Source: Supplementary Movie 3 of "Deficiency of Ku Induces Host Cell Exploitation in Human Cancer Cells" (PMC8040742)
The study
The authors use HCT116 human colorectal cancer cells in which the Ku70 gene (XRCC6, DNA double-strand break repair and telomere protection) can be deleted with 4-hydroxytamoxifen (4-OHT), and follow the behaviour of the surviving cells by live imaging.

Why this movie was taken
To follow individual Ku70-null cells and their neighbours. Cells were treated with 10 nM 4-OHT for 5 days. Two Ku70-null populations were mixed 1:1 one day before imaging: green (H2B-EGFP in nuclei, Palm-EGFP at membranes) and red (H2B-mRFP in nuclei, Palm-tdTomato at membranes). Only a small fraction visibly shows the membrane reporter; nuclear signal dominates. Left panel: phase contrast; right panel: the same field with green and red fluorescence merged. One image every 5 min for about 48 h; clock printed at top left. Scale bar 25 µm. Yellow arrows are the authors' tracking marks; the caption calls one tracked cell a giant cell.

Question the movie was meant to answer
How do the tracked Ku70-null cells move, change shape and divide or not, and how do they behave relative to each other over two days?

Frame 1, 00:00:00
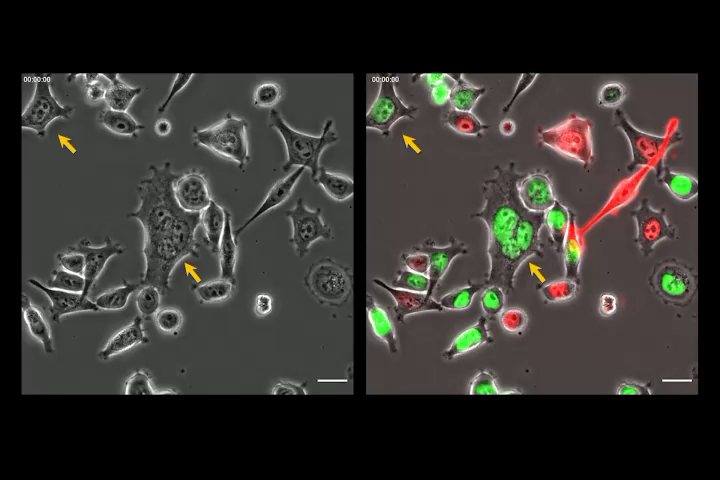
These are HCT116 colorectal cancer cells five days into induced loss of Ku70. With Ku80, Ku70 normally caps broken DNA ends for non-homologous end joining and helps protect telomeres. Human cells die without Ku, but why is debated: Ku80 loss shortened telomeres in HCT116, whereas Ku70 loss in another human line killed without clear telomere loss or lethal DNA damage (PMC10374653). The survivors may therefore carry unrepaired or fused chromosomes that hinder division. H2B-EGFP and H2B-mRFP report chromatin in two mixed Ku70-null populations, so a cell carrying both labels could reveal fusion or engulfment.

At the start, the cells are sparse and very unequal in size and shape, rather than packed into the epithelial islands typical of HCT116. The central tracked cell is a giant, about 100 µm long, spread flat and anchored by many short protrusions. Its several large H2B-EGFP nuclei or lobes, with nucleoli visible, indicate interphase. Failed cytokinesis, mitotic slippage or fusion between EGFP cells could have produced it; no mRFP is evident in its nuclei. Smaller cells of both populations lie around it, one rounded against its edge. A slender neighbour shows both signals where a tdTomato-filled process meets it, more likely overlap than fusion. The second tracked cell is spread, with an H2B-EGFP interphase nucleus. A few shrunken, refractile bodies are probably dying cells.

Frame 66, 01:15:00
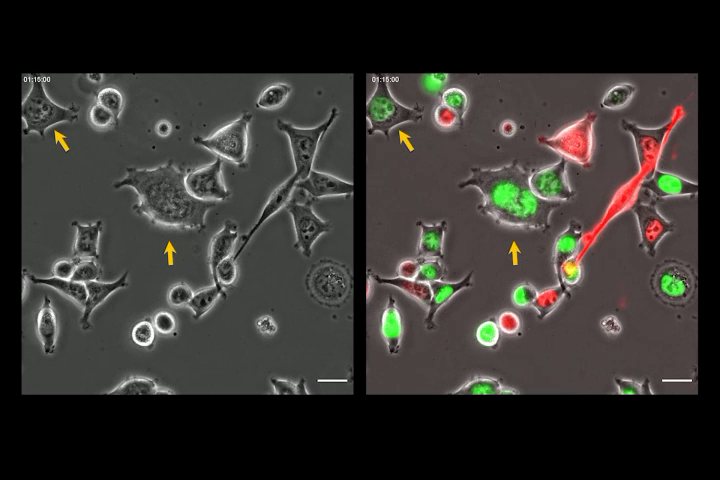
The giant cell is pulling in its long tail and reorganising its whole body while it stays in interphase. Between about 20 and 60 minutes the tail comes away from the small cells at its end and retracts, probably by actomyosin contraction and adhesion release, leaving a shorter, broader cell. Its nuclear lobes swing with the body and pack closer together. Their nucleoli become hard to see in both H2B-EGFP and phase contrast, but the lobes stay broad and lose only about a tenth of their projected area, so thickening of the contracting cell explains this better than chromosome condensation.

The rounded EGFP neighbour flattens against the giant's edge without entering it. Below, a spindle-shaped EGFP cell rounds up by 50 minutes, perhaps for mitosis, but no chromosome plate or division follows yet. The double signal moves from one EGFP cell to another as the tdTomato process touches each, strengthening the case for overlap rather than fusion. The second tracked cell stays spread in interphase.

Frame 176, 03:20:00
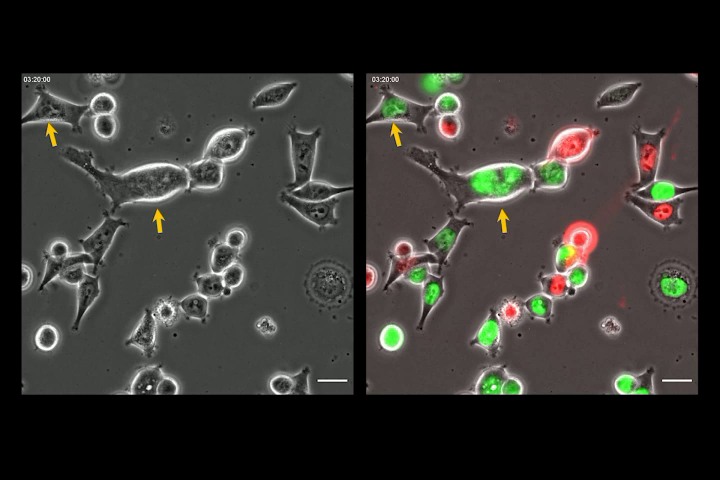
The giant cell has stayed in interphase and is polarising to migrate. It extends a broad lamella away from its EGFP and mRFP neighbours, retracts most of its opposite side and thickens into a bright-edged, elongated body. Front protrusion and rear actomyosin contraction probably drive this. Before 03:00 it also sends out, then withdraws, a process that reaches a small EGFP cell. Its H2B-EGFP lobes remain broad and uncondensed.

Between 02:40 and 03:20 the tdTomato cell loses its far anchor, recoils, leaving a faint membrane trail, and rounds against an EGFP cell. The double signal covers only part of that neighbour's nucleus, which still favours overlap.

An EGFP cell that was round at 01:15 respreads with one nucleus, so rounding here need not mean division. Its mRFP neighbour blebs from 01:55, probably dying. Another spindle-shaped EGFP cell rounds by 03:00, with no division yet. The second tracked cell elongates until it touches a nearby mixed pair.

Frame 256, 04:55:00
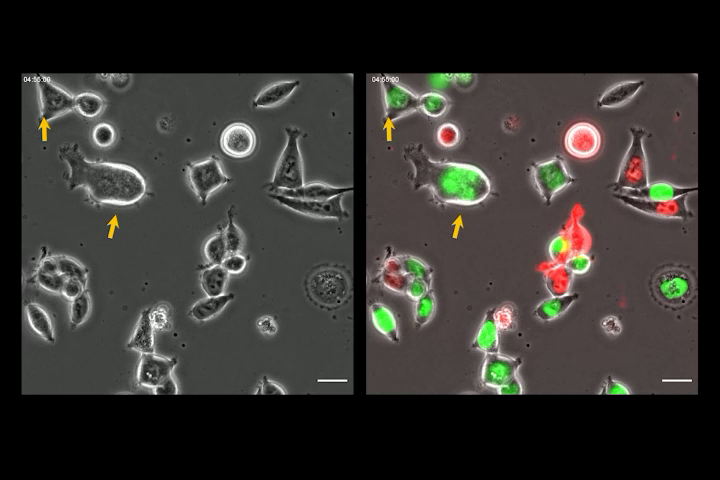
The giant cell migrates away from its neighbours and breaks its last contacts, still in interphase. An EGFP cell touching its lower process lets go by 03:40. The EGFP neighbour at its rear stays attached while the giant's ruffling lamella leads away. Their contact narrows, draws into a thin tether by 04:40 and is gone by 04:55. The giant's rear then rounds up and the neighbour becomes four-cornered, as expected when traction overcomes cell-cell adhesion. The giant's nuclear lobes crowd together but stay uncondensed.

The large mRFP cell rounds by 03:40 and remains round for over an hour, which could be mitotic arrest, though no chromosome plate is resolved. The EGFP cell that was round at 03:20 respreads by 03:50 with one nucleus, again without dividing. The tdTomato cell sends out new protrusions, and the double signal shifts with its membrane, further favouring overlap. The blebbing mRFP cell breaks into vesicles, consistent with apoptosis. The second tracked cell shortens into a triangle, keeping contact with its small EGFP neighbour.

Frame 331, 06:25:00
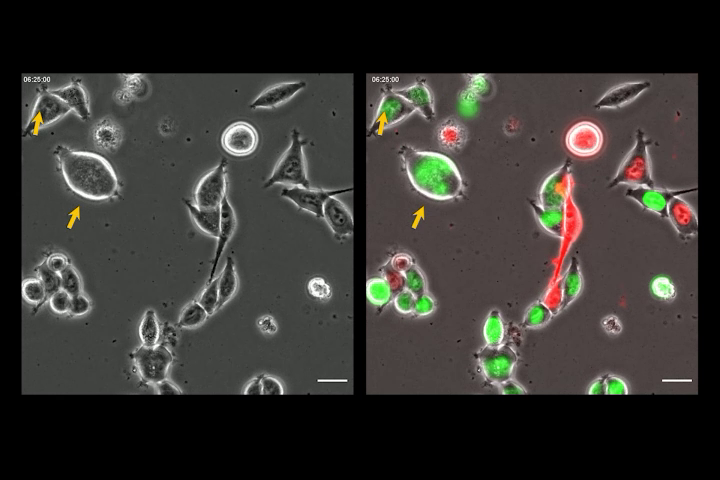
The giant cell has stopped advancing: its broad lamella is reabsorbed by about 05:55, leaving a thick oval body with short protrusions at its ends. Its H2B-EGFP lobes stay broad and uncondensed, so this looks like loss of spreading or front-rear polarity in interphase, not mitosis. The cell it shed moves off, reaches the tdTomato cell by 05:35 and lies along it. The double signal then appears on this new partner and is gone from the former one by 06:10, again as overlap predicts. The tdTomato cell's connection to the lower mRFP cell stretches into a long, intact process.

Death continues. A large, flat EGFP cell, still spread at 05:55, collapses by 06:10 into a shrunken, refractile body, probably by rapid apoptosis. The small round mRFP cell near the giant blebs from 05:15. The earlier apoptotic mRFP body loses its signal by 05:55, suggesting membrane rupture. The large mRFP cell remains round without dividing, nearly three hours on; another rounds briefly by 05:15, then respreads with one nucleus.

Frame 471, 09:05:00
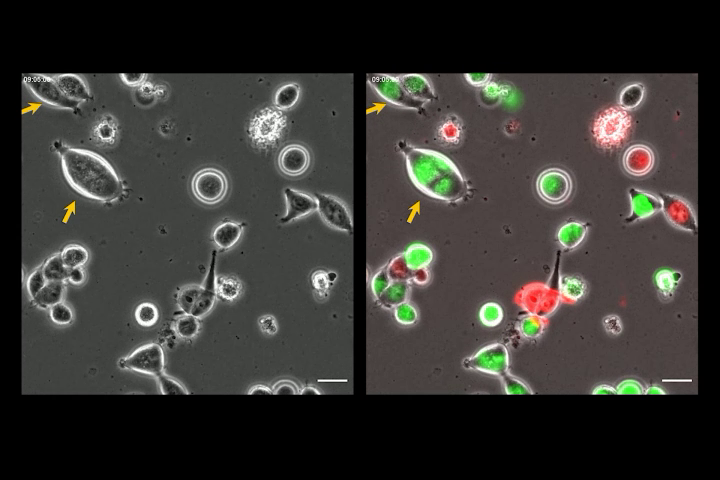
Several Ku70-null cells round up here, and none is seen to divide. The large mRFP cell, round since 03:40, becomes oval by 07:15, blebs violently by 07:45 and is still blebbing at 09:05. Blebbing after about four hours of rounding could be the start of death after failed mitosis, perhaps from fused chromosomes, but detachment in interphase is not excluded. The triangular mRFP cell is round from 07:15 and a large EGFP cell from 07:45; neither shows a resolved plate. A smaller EGFP cell, round by 06:50, blebs at 08:15 yet has respread with one nucleus by 09:05, so neither rounding nor blebbing commits a cell to death.

Between 07:15 and 07:45 the tdTomato cell recoils onto its mRFP neighbour, trailing a thin membrane thread. Its former EGFP partners lose the double signal, strongly supporting overlap; a slender EGFP neighbour blebs, probably dying.

The giant cell re-elongates slowly in place, its lobes uncondensed. The second tracked cell stays in interphase beside its EGFP neighbour.

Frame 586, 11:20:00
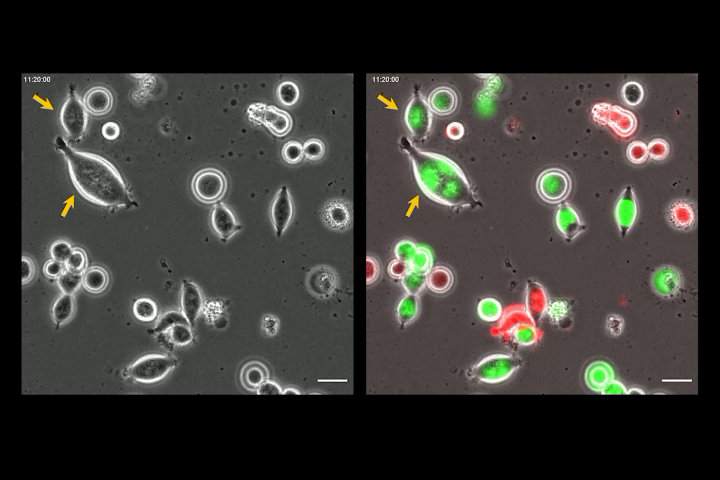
A Ku70-null cell cleaves here, the first seen to do so. The mRFP cell that has been round since 07:15 turns oval by 10:35, pulls its H2B-mRFP chromatin into two masses at 10:40 amid strong cortical blebbing, and is two rounded daughters by 10:55, still touching at 11:20. Rounding to cleavage took over three hours, against roughly an hour or less in typical HCT116 cells, so checkpoint delay from misattached or fused chromosomes is likely. Loss of Ku70 therefore slows mitosis without always blocking chromosome separation and furrowing, although final separation is not shown. The large EGFP cell round since 07:45 remains undivided.

The large mRFP cell keeps blebbing, then becomes elongated by 11:20, with blebs at one end and a smooth other end, so it is still active. Another mRFP cell loses its EGFP partner by 09:30 and blebs by 09:55, while a shrunken EGFP body swells into a pale remnant, suggesting secondary necrosis.

The giant lengthens in interphase. The second tracked cell's EGFP neighbour rounds up, and the tracked cell becomes spindle-shaped and moves close to the giant's upper tip without fusing.

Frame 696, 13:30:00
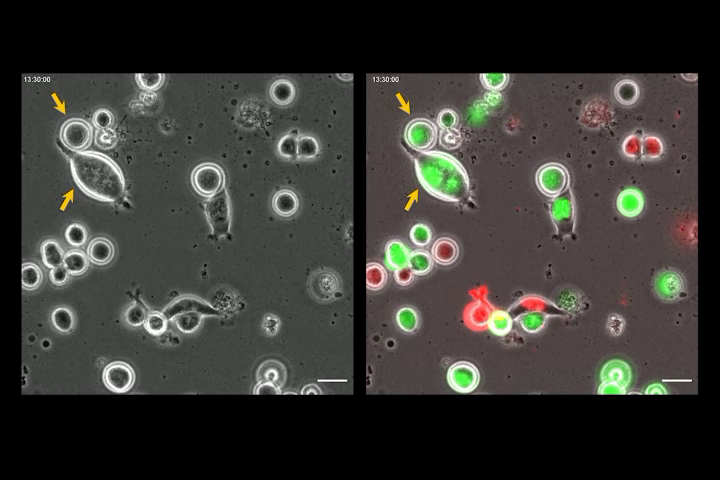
Ku70-null cells keep rounding and dying here, while the first cleaved pair persists. The two mRFP daughters flatten against each other from 11:45, each with its own chromatin, and stay paired, so they survive at least two and a half hours after cleavage.

The second tracked cell rounds by 11:45 against the giant's tip, briefly becomes oval, then stays round from 12:25. Without a resolved plate, mitotic entry and loss of adhesion both remain possible. Their outlines stay separate, so there is no sign of fusion. Its EGFP neighbour, round until 12:40, splits abruptly by 12:50: one small round body keeps the H2B-EGFP, while a blebbing body beside it holds almost none. A very unequal cleavage or apoptotic fragmentation would both fit. The giant shortens slightly, lobes uncondensed.

The blebbing large mRFP cell collapses by 12:25 into a granular remnant with little H2B-mRFP left, suggesting membrane rupture and death. Three spindle-shaped EGFP cells round up undivided, and the large EGFP cell is still round nearly six hours on.

The tdTomato cell also rounds by 12:50. Double signal follows its process over one EGFP cell and leaves another as it withdraws, again indicating overlap.

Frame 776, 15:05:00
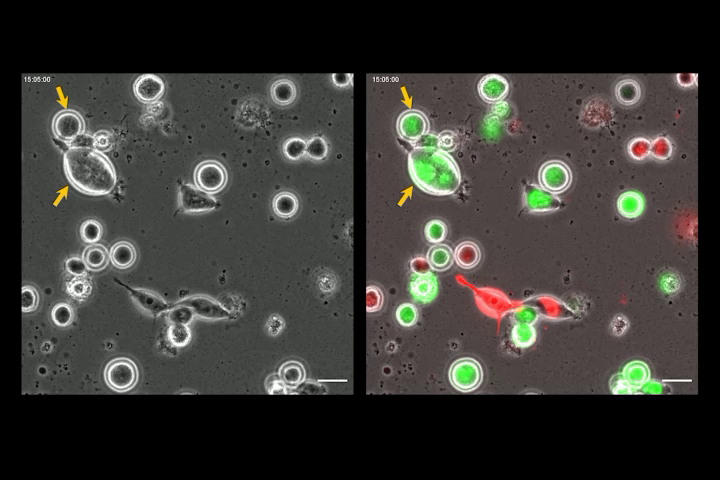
Loss of spreading again proves reversible in a Ku70-null cell. The tdTomato cell, round at 13:30, respreads from 13:45 and by 14:00 is a spindle with one nucleus and a visible nucleolus, so it had rounded without dividing. As its membrane slides off the round EGFP partner, the double signal there fades, then appears where its new process meets the next EGFP cell by 15:05, as overlap predicts.

The giant draws into a shorter, broader oval, probably by cortical contraction, its lobes uncondensed. The second tracked cell stays round at its tip, over three hours without dividing. From 14:00 the small EGFP body beside it flattens into the gap between the two, so it is probably a living cell: it may be the product of an unequal division that kept the chromatin, its blebbing partner having kept almost none.

A bright EGFP cell in the cluster becomes granular and blebbed from 14:00, probably dying. The mRFP daughters become rounder, still paired and unspread four hours after cleavage. The large EGFP cell is still round after seven hours.

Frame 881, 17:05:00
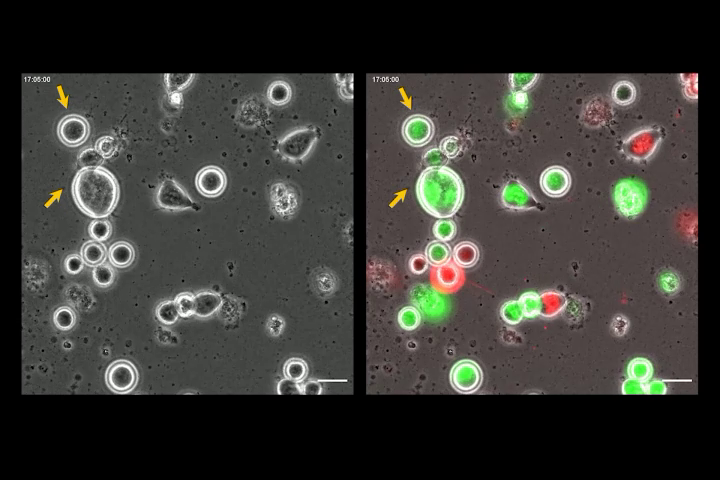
Two Ku70-null cells start to divide and fail here. The two mRFP daughters, still a waisted pair at 15:20, draw together by 15:45, and by 16:05 they share one elongated outline holding two chromatin masses; they remain one spreading body to 17:05. Most likely abscission never finished and the furrow regressed, perhaps because a bridge of fused chromosomes joined the daughters; sister fusion after abscission is possible. The large EGFP cell, round since 07:45, meanwhile wrinkles at 16:05, blebs all over by 16:15 and develops an indentation on one side by 16:30, then rounds into a single sphere again at 16:35. An aborted, one-sided cleavage after about eight hours of arrest fits this best, though a burst of blebbing alone is possible. Either failure leaves one cell with a doubled genome, a plausible origin for giants.

The giant itself loses its end protrusions by 17:05, becoming a smooth oval with uncondensed lobes. The second tracked cell, still round and undivided, separates from its tip.

Death continues: an mRFP cell becomes granular by 15:20, the blebbing EGFP cell in the cluster disintegrates by 16:25, and a long-round EGFP cell collapses by 17:05. The tdTomato cell detaches from its EGFP partner by 16:05 and rounds by 16:25; that partner loses the double signal, again indicating overlap.

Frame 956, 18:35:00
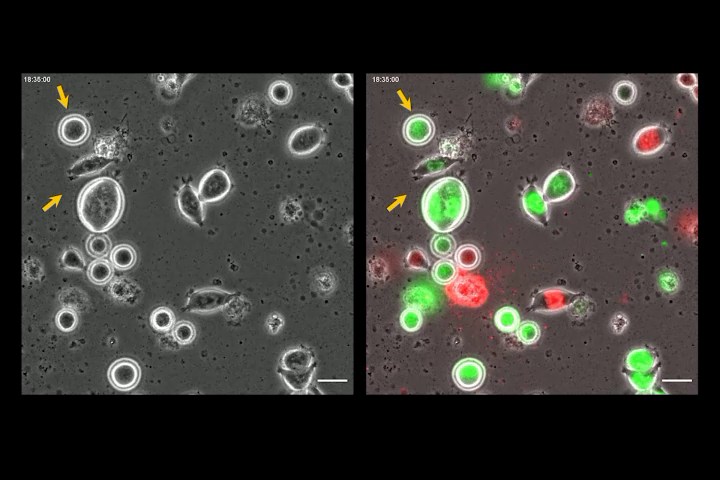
Rounding leads to opposite fates in neighbouring Ku70-null cells, and none divides. The tdTomato cell, which survived its earlier rounding, now dies: it turns granular and blebbed from 17:35, swells by 18:15, and by 18:35 is a ragged remnant shedding labelled debris, consistent with apoptosis followed by membrane breakdown. An EGFP cell to the right blebs and breaks into labelled bodies by about 18:05.

Meanwhile the small EGFP cell between the tracked cells leaves the giant's tip and spreads into a spindle by 17:50, confirming that it is alive. A central EGFP cell goes from round to oval by 17:35 and adheres to its neighbour, still with one nucleus. An mRFP cell frees itself from two round EGFP cells and elongates. The upper mRFP cell, probably the re-fused pair, extends, then contracts into an oval by 18:35.

The giant stays smooth and rounded, its lobes uncondensed. The second tracked cell remains round and undivided after nearly seven hours, making ordinary mitosis increasingly unlikely and leaving prolonged arrest or loss of adhesion.

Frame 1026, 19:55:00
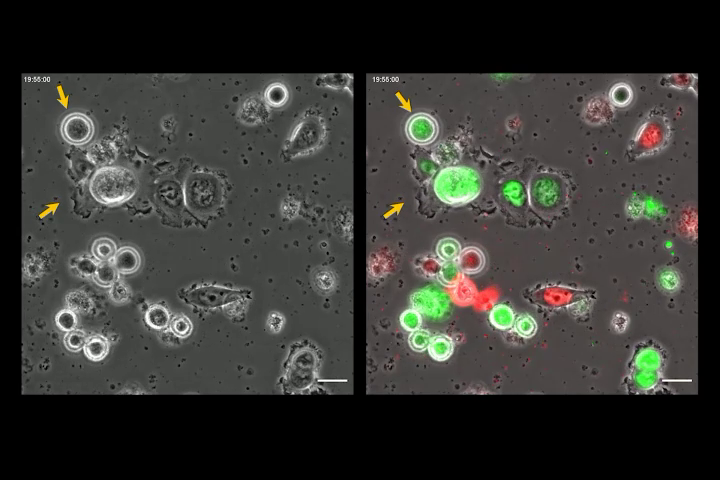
Adhesion and protrusion return across much of this Ku70-null population. The giant, smooth at 18:35, turns and pushes out a process by 19:15, then broad ruffled lamellae by 19:55, nearly reaching the central EGFP pair. Those two cells flatten from 19:25, exposing nucleoli and a straight shared border without fusing, and the upper mRFP cell spreads too. A second field from the same study (Movie 1) shows the same focus jump at 19:20 followed by the same burst of spreading by 19:55, so a cue common to both fields, probably a change in the medium or another disturbance of the culture, drives it; defocus alone cannot explain lamellae that persist. The giant's lobes stay uncondensed.

A large EGFP cell, round for hours, changes abruptly between 19:00 and 19:10, just before that jump, and by 19:15 it is three touching bodies. By 19:35 two are left, both smooth and holding H2B-EGFP at 19:55 beside another round cell. A late three-way division that is already losing one of its furrows fits better than apoptotic fragmentation.

Two EGFP chromatin masses at the lower edge now share one spreading outline, so fusion is possible, but tight overlap is not excluded. The dead tdTomato cell tears into pieces. The second tracked cell ignores the spreading, still round and undivided after eight hours.

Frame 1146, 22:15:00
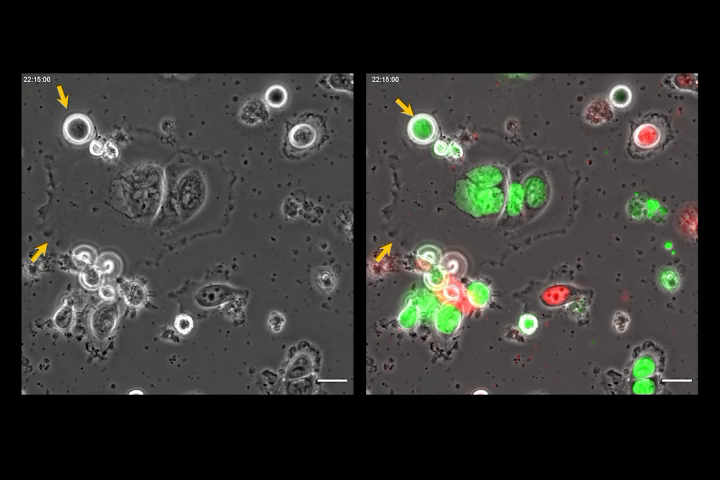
The giant now spreads to an extreme degree, so its earlier rounding was a reversible loss of spreading rather than terminal decline. Its lamella flows outward and meets that of the central EGFP pair by about 20:40, and together they form a sheet roughly 160 µm across. Actin-driven protrusion with new adhesions probably flattens the giant, exposing deep clefts and nucleoli in its uncondensed lobes. A bright border still separates it from the pair, arguing against fusion. The border within the pair grows fainter by 22:15, which flattening could explain.

The small EGFP cell beside the giant becomes a chain of refractile bodies by 20:15–20:40, displaced off its edge by 21:05, probably apoptotic and not engulfed.

In the lower cluster, the last two bodies left by the three-way cleavage at 19:10 come back together: between 20:40 and 20:50 their chromatin masses merge into one outline, which then spreads with a single large H2B-EGFP nucleus. Furrow regression is the likeliest cause, and it leaves one living, probably polyploid cell. Another EGFP cell leaves its neighbour and reaches the tdTomato remnants, where double signal again marks overlap. The upper mRFP cell rounds. The second tracked cell remains round and undivided after over ten hours.

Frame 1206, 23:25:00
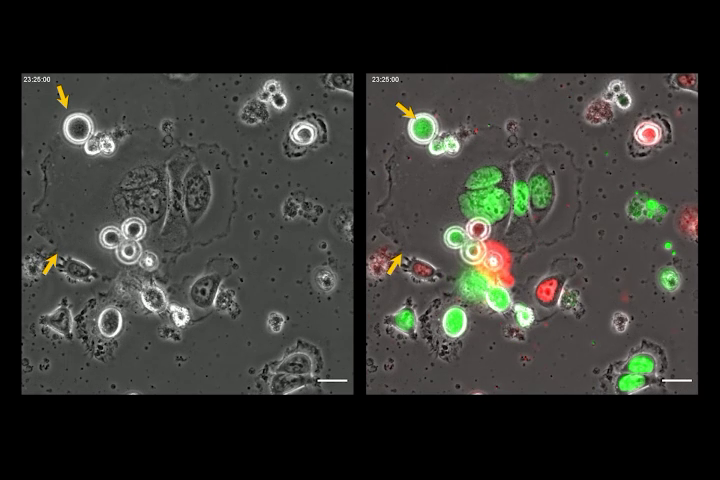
The lower cluster of Ku70-null cells loosens as its living members pull away from the labelled debris, which settles several possible fusions. A small mRFP cell separates from under a round EGFP cell by 22:50 and spreads with one nucleus. The double signal disappears from the EGFP cell on the tdTomato remnants as it slides free, by 23:10–23:25. Both favour overlap. The EGFP cell that rejoined at 20:50 parts from an older EGFP neighbour by 22:35; the neighbour becomes triangular, while the rejoined cell stays a single oval with one large H2B-EGFP mass above a broad, ruffled skirt. Its failed division is therefore lasting.

The giant holds its spread form, so this is a sustained, adherent interphase state. Its lobes turn slightly but stay uncondensed, and three round cells drift onto its lamella without entering it. The border within the central pair sharpens again, so its earlier fading was probably flattening, not fusion.

A smooth, long-round EGFP cell near the top abruptly breaks up at 22:55 into one larger body with most of the H2B-EGFP and one or two smaller ones, still touching at 23:25. An unequal or failed cleavage and apoptotic blebbing both fit. The second tracked cell stays round and undivided after more than eleven hours.

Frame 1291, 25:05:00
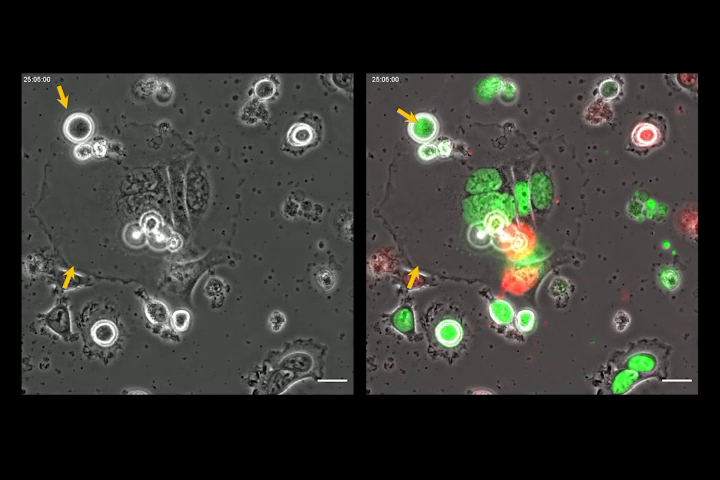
The giant is still spreading, and it now advances toward neighbouring cells while staying in interphase. Its lower lamella reaches the small mRFP cell by about 24:15, and by 25:05 its ruffled margin runs along or over that cell toward the EGFP spindle below. Actin protrusion probably drives this; the mRFP nucleus stays distinct at the edge, so fusion is not indicated. A small round mRFP cell turns yellow only as it drifts over the giant's lower lobe, which overlap explains.

The spread mRFP cell moves into the labelled debris between 24:15 and 24:45 and takes on double signal there, again most simply overlap. Below, a blebbing EGFP cell smooths into a sphere by 25:05, so its blebbing was reversible. The EGFP cell whose three-way cleavage had failed rounds into a sphere by 24:15 on its flat skirt, perhaps entering mitosis again.

The broken-up EGFP cell near the top also comes back together: two touching bodies at about 24:00 are one sphere by 24:30, and by 24:45–25:05 it darkens in phase and puts out adhesive spikes. It is alive, so this was a reversed cleavage or reversible blebbing, not death. The second tracked cell remains round after more than thirteen hours.

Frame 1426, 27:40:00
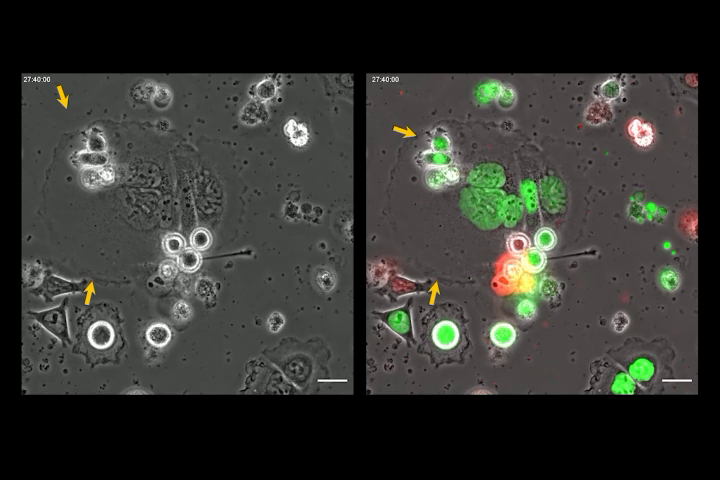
The second tracked Ku70-null cell finally attempts to divide, about 14 hours after rounding, and it does so three ways. It is still a smooth sphere at 26:00; its H2B-EGFP becomes lobed by 26:15, the cortex blebs at 26:20, and by 26:35 there are three unequal chromatin masses, two large and one small, in three touching bodies. The small one joins its neighbour by about 27:05, leaving two main bodies, which darken in phase and flatten with small edge protrusions by 27:40. Separation of chromatin with furrowing and recovery shows that the long round state was a mitotic arrest. A multipolar spindle, as expected after centrosome or genome doubling, is the likely cause, though no spindle is labelled. The upper mRFP cell pulls in its skirt, blebs at 25:40 and from 26:30 becomes a refractile, lobed body, probably dying.

The giant stays spread, with uncondensed chromatin. The round cells drift off its lower lobe by 27:40, one showing only mRFP, which confirms overlap rather than uptake or fusion.

Beside them, the EGFP spindle contracts by 25:55, leaving a thin process, and gains double signal where it overlaps the mRFP material. Below, one EGFP cell turns pale and granular, probably dying, while its oval neighbour rounds. A border now separates the EGFP pair at the lower edge, weakening the earlier fusion suggestion.

